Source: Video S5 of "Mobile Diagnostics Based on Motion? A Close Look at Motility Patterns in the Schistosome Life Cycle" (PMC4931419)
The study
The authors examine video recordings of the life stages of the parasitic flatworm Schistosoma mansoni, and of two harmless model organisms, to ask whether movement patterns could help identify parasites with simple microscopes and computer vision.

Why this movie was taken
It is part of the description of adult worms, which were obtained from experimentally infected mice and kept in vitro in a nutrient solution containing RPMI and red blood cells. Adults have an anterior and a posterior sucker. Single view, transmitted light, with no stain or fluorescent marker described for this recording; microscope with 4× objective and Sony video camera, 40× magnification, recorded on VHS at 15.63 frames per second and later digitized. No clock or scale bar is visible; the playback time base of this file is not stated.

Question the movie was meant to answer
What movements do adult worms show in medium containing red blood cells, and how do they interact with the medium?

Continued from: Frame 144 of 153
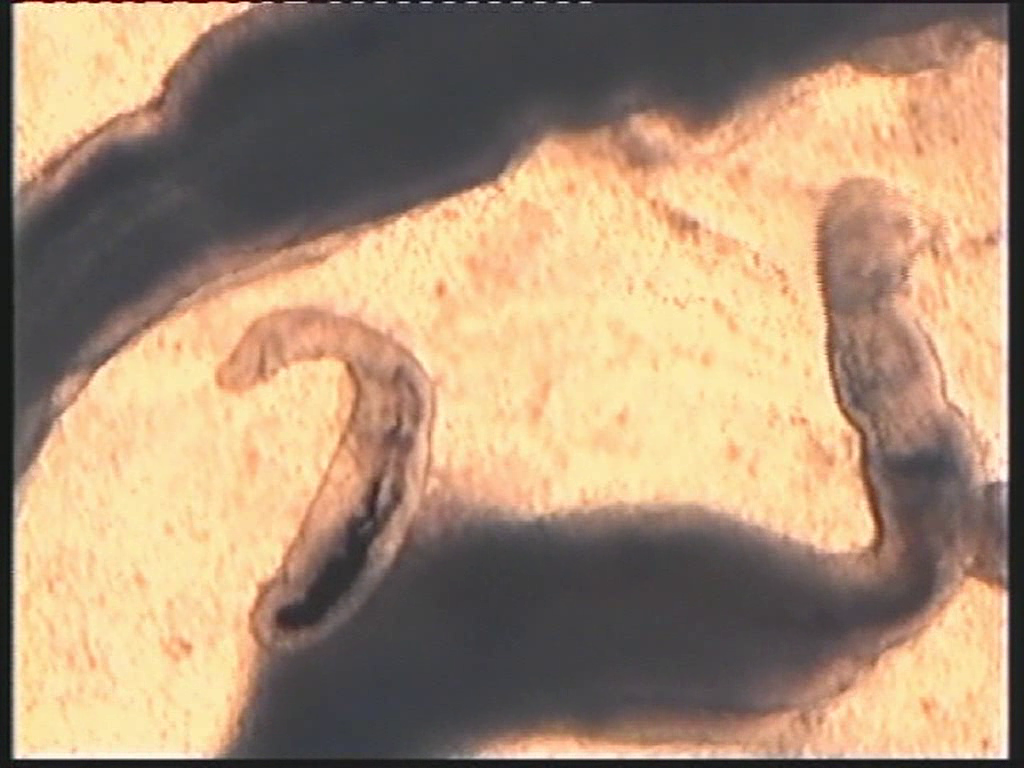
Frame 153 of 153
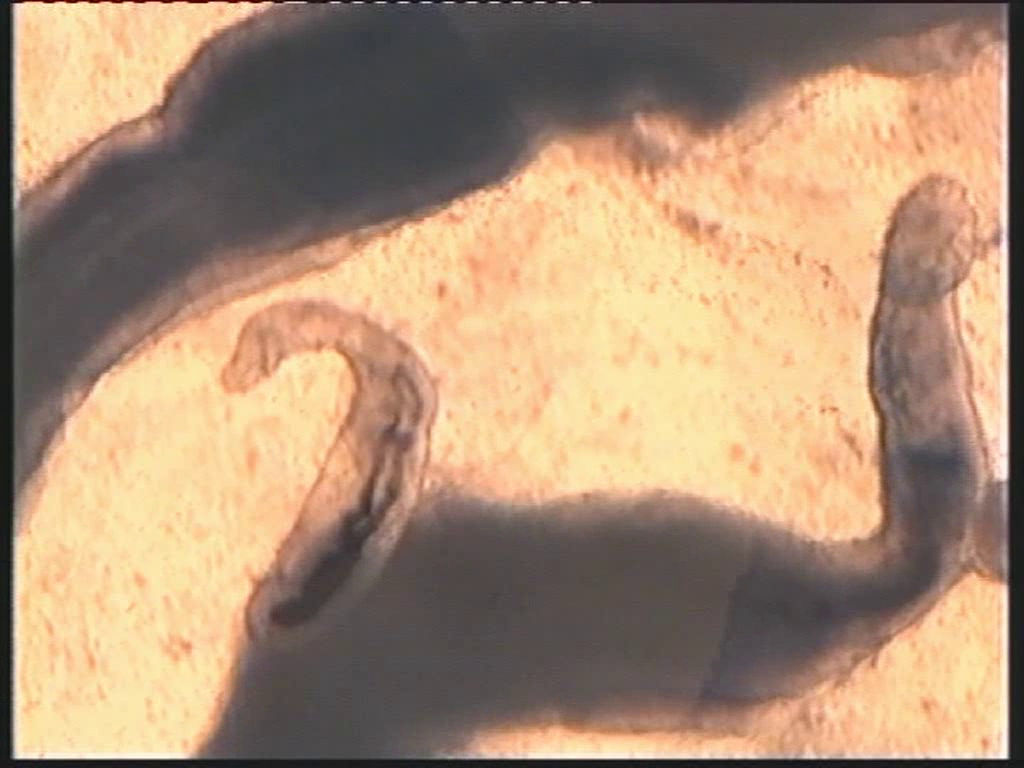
The large worm is swinging its forebody upright and away from the small worm, tip included, while the dark band and projecting bulge at its base shift little. The forebody therefore bends about the junction, probably through longitudinal-muscle shortening on the far side; the ventral sucker could brace the pivot, but no grip is visible. The curved border behind its rounded tip fits the rear wall of an oral sucker. Behind, the trunk's flank keeps creeping past the small worm. The late straight-edged paling across the trunk is probably the next shot fading in.

The head carries its swing into the red-cell clump it had been pushing. The clump moves a little farther ahead, then disappears against the outer side of the oral sucker, where fine flecks remain. The cells may have been taken in, pushed underneath or simply covered; the image cannot separate these. Some suspended cells left behind the forebody trail after it, even at a distance, while others close to it stay still, so what a cell does depends more on whether it is afloat, probably on its depth, than on its distance from the worm.

The small worm keeps its hook; its tip narrows slightly late on. The knobbly worm is almost still.

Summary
Schistosomes move by setting body-wall muscles against internal fluid, with no rigid skeleton. Three worms, differing greatly in activity, lie among red cells; timing is by frame because the time base is unknown.

The large worm beside the small worm's rounded end did most. It withdrew and returned (frames 1–39), swept a curved bend through the medium (39–107), then extended a pale forebody (about 96–144). By 153 the forebody stood upright, probably narrowed by circular muscle and bent by one-sided longitudinal shortening. A bulge at its base is probably the ventral sucker, its rounded tip the oral sucker, and the dark band between them the transverse gut [PMC4133383].

The small worm kept its hook but repeatedly extended, curled and pleated its forebody (from about 48). Its rear was displaced and probably rolled as its neighbour came near (79–107 and 125–144) and rolled back between (107–120). The knobbly worm, probably a male, moved sideways (27–39), slid lengthwise (39–70), crept, shifted abruptly after 125, then almost stopped.

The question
Partly answered. Adult-type movements are clear: sliding (39–70), sweeping bends (39–107), and forebody extension and swinging (107–153). The small worm adds local curling and pleating (48–153), although its adulthood is uncertain.

The worms stir the medium. Red cells behave as two intermingled groups: many stay still even when a worm passes over them, probably settled on the floor, while roughly a quarter to two fifths of those in the gap between the large worms move together and reverse as the nearby worm reverses (20–107). These are probably suspended in fluid that the worms displace. The large worm's head also pushed a clump of red cells ahead of it and then covered it with the oral sucker (134–153). The published caption for this video refers to ingestion of red cells; this contact is the nearest candidate, but no cell is seen entering a mouth. In other recordings male worms took red cells with rapid grabbing motions of the oral sucker [PMC4133383]; none is resolved here. Dark gut contents suggest earlier blood feeding only. No sucker grip or firm sticking to the tegument was shown.

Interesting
1. The small worm is far smaller than its neighbours, with no reproductive organs evident. Its caeca seem to join near mid-body (94–107), but joined caeca are already present in 15-day juveniles [PMC8034724], so they do not show adulthood. It may be a juvenile or a stunted adult. Moderate confidence in immaturity; low on the cause. Staining reproductive organs and comparing worms of known age would test this.

2. The small worm's mid-body gut pales and its inner wall opens whenever the large worm comes close, and both largely recover when it withdraws (79–125). That linkage favours a passive roll over gut squeezing, so changes in the outline of gut pigment need not mean gut movement. Moderate confidence. Imaging in two planes, with the neighbour removed, would separate these.

3. The large worm's forebody swings about a nearly fixed junction by the probable ventral sucker (144–153), bringing the mouth into a red-cell clump while the trunk still creeps. The forebody may have separately controlled musculature that lets the mouth search while the rear is braced. Moderate confidence in regional bending, low in bracing. Focused imaging on a transparent, force-sensing substrate would show whether the sucker grips and whether the clump is eaten.

